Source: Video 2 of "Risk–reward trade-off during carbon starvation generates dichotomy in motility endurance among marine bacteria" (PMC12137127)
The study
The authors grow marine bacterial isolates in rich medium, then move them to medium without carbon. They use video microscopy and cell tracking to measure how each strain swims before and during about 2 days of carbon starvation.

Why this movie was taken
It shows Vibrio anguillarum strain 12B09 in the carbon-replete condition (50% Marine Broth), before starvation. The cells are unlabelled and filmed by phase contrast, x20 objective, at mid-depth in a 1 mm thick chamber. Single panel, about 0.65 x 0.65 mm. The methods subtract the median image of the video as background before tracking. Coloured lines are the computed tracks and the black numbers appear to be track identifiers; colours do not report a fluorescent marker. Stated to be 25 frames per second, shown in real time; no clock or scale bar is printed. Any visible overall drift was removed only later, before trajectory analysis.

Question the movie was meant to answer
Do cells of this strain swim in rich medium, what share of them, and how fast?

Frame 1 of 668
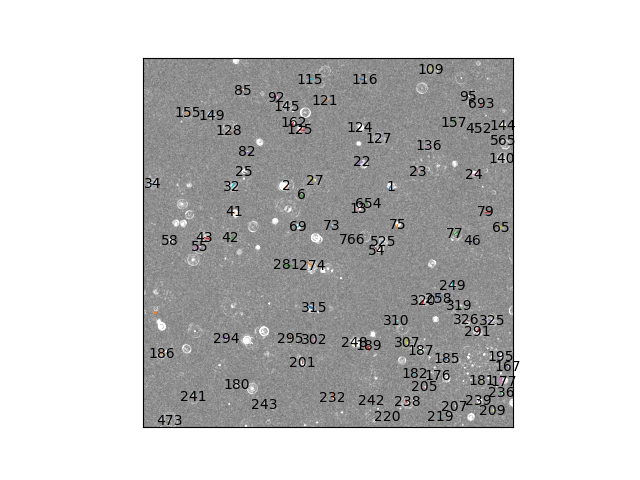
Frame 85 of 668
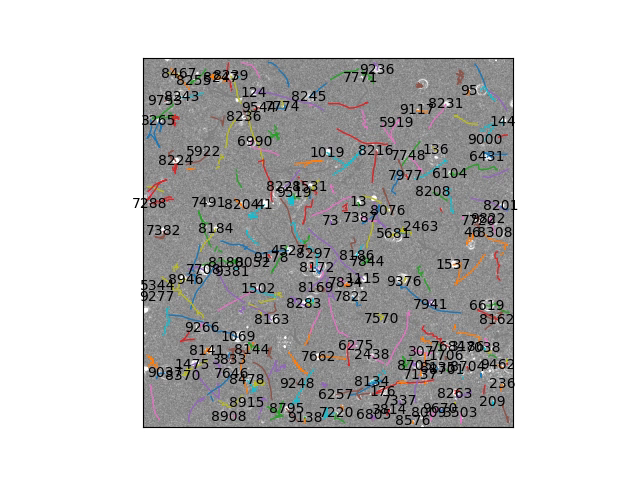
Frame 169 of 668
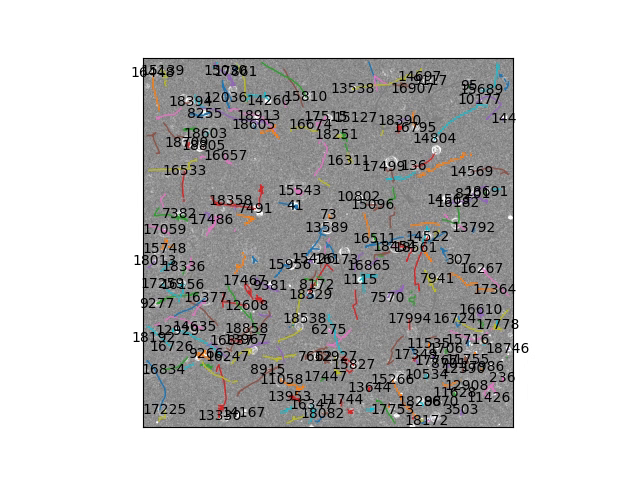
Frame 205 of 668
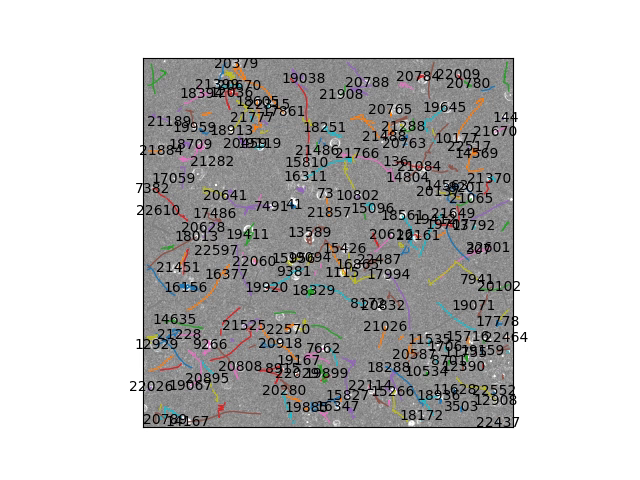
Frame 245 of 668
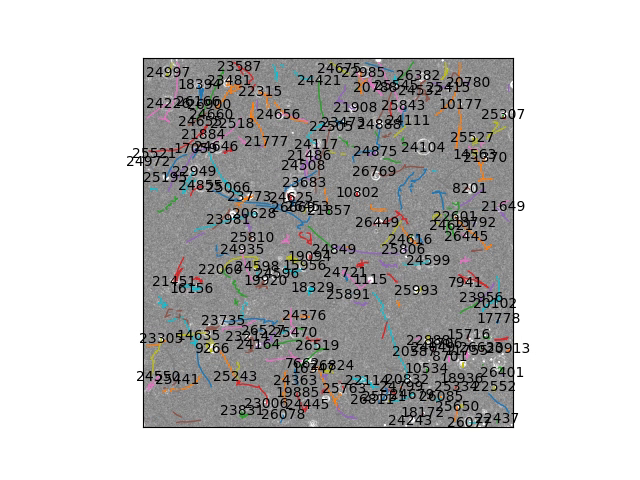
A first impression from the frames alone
Single swimmers switch between long directed runs and seconds of confined, active dwelling. Seen in frames: label 1115 makes a nearly straight diagonal run of roughly 190 µm in about 3 s (frames 20-96, roughly 60-65 µm/s). It then stays within a patch about 60-65 µm across for about 6 s (frames 96-248), still moving back and forth and not simply following the drift. Label 8172 shows the opposite order: it stays within about 50 µm for nearly 4 s (frames 77-172), then leaves. Labels 7570, 6275, 7941, 52578 and 58188 also linger for several seconds while moving in directions the drift cannot explain. Inference: besides swimmers and non-swimmers there may be a high-turning, low-dispersal mode that a fed cell enters and leaves, for example through a change in switching rate or a local chemotactic response. Speed alone would miss it. Caveat: cells that stay local and in focus are preferentially tracked for long, and identifiers may be swapped.

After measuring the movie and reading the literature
Run-then-linger paths are ordinary run-reverse swimming
Some fed Vibrio anguillarum cells do swim straight for seconds and then linger while still swimming (34 of 118 long tracks by my measure), but shuffling each cell's own runs gives about as many, so no separate lingering mode is needed.

What cannot be tested comes first: no chemotaxis mutant, 3D data or unlabelled images are available, labels hide the cells, and one statistic went against my reading.

In rich medium Vibrio anguillarum 12B09 cells swim at about 50 um/s. The first reader saw some cross much of the field and then linger in a small patch, and proposed a high-turning mode that a cell enters and leaves.

The paths are real: all 7 named cells were recovered by reading the printed track numbers. Cell 1115 travels 194 um in 3.0 s, then swims 214 um of path in 6.1 s while moving only 22 um net, turning sharply about ten times. Cell 8172 does the opposite. Drift is 3 um/s and cannot explain this. Of 118 motile tracks of 4 s or more, 34 show both a long run and a dwell.

A separate mode is not needed. A cell that reverses every half second goes nowhere, and one that by chance does not turn for three seconds goes far. Shuffling runs and turns within each real track leaves 29 such tracks (23-34) against 33 observed, and shuffling 1115's own runs recreates its dwell in 23% of trials. Straightness in neighbouring seconds is no more alike than after shuffling (p=0.50). Run durations have a coefficient of variation of 0.67. In simulated movies with strong switching between two turning rates it exceeds 0.70 in 23 of 24; with one rate, in 0 of 12. No turning hot spot appears.

Against this, net displacement in neighbouring seconds is more alike than shuffling gives (p=0.02; p=0.10 over four window offsets). The excess is clear in apparent speed (p=0.005) but absent in straightness. That fits slow changes of speed or of tilt to the focal plane, which this 2D movie cannot separate. Run durations two apart are also correlated (0.18), which unequal forward and backward runs could give. Weak switching passes my tests too often to be excluded.

In the starved 12B09 movie 2 of 36 tracks show the combination, but those swimmers are slower, so this does not test the mode.

The source paper already describes run-reverse or run-reverse-flick walks in these videos and gives only averages. In the related V. alginolyticus, reversal intervals have a refractory period, near-exponential tails and negligible correlation, the same kind of process. I judge the observation correct and ordinary for this movie; I claim nothing about other strains.

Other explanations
(a) Switching of turning rate within a cell (the first reader's mode). A strong switch is disfavoured by CV (positive control 23 of 24) and by straightness. A weak one is not excluded. For it: the net-displacement statistic (p=0.02). About 6%.

(b) Slow change of apparent speed within a track (true speed or tilt). Supported by the path-length correlation. Probably present as a modifier; it is not a turning mode and does not by itself explain the folding back.

(c) Stable differences between cells in rate or speed. Slower cells show more detected turns (a check plot, partly noise). Gamma-distributed rates raise the pooled net-displacement correlation from about 0.13 to 0.27, equal to the real 0.27. Likely a modifier, not a switch.

(d) Local chemotactic hot spot. Turn-density map chi 61.4, inside the roll null 42.6-65.6 and relocation null 33.0-66.0; 93 um bins, whole movie pooled, so a brief or small hot spot would be missed. About 4%.

(e) Identity swap or drift. Drift excluded. Swap not excluded, unlikely. About 4%.

(f) Focus selection. Requiring <=40 um depth gave 77.9% dwelling against 75.3% without, but lowered run-plus-dwell from 20.8% to 7.8%, so it would not create such tracks.

The remaining few percent is unassigned.

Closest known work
PMC4640873 (passages opened), the nearest: freely swimming V. alginolyticus. Motor-reversal intervals are peaked (about 0.27 and 0.37 s) with a refractory period, near-exponential tails, Fano factor 0.63 and negligible correlation between successive intervals. Same here in kind: dead time (partly from my detector), near-exponential tail, Fano 0.72, lag-1 about zero. Differs: other species and medium, no analysis of dwelling found in the passages read.

PMC4659942 (passages opened): 3D tracking of V. alginolyticus run-reverse-flick and individuality. It warns that 2D tracking makes turn detection hard and biases run lengths. Differs: other species; stable differences between cells, not switching within a cell.

PMC12137127 (source, passages opened): same movie, same description of the walk, averages only.

PMC8478464 (search listing only): V. cholerae 3D tracking, not opened.

Left as new: only that 12B09 in rich medium fits this known pattern.

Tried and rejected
Digit reading with fixed 9-pixel spacing missed labels such as 1115; replaced in a check. The first track build took a late misread for 8172; a birth-order constraint fixed it. The first one-rate simulations were not rate-matched; replaced in a check and given positive controls in a check. The lag-1 test was dropped as a strong argument: simulated one-rate (0.04 +/- 0.06) and two-state (about 0.1) values overlap. The turn-count test has modest power (z >1.64 in 9 of 24 strong two-state simulations), and so has the run-plus-dwell count (11 of 24). The single-track test (0 of 34) was not given a positive control. Not run: 3D tracking, chemotaxis mutant, raw unlabelled images. My turn detector is strict (55 deg; 0.79 turns/s against 2.2/s in the paper's table for the strain) and misses short runs.

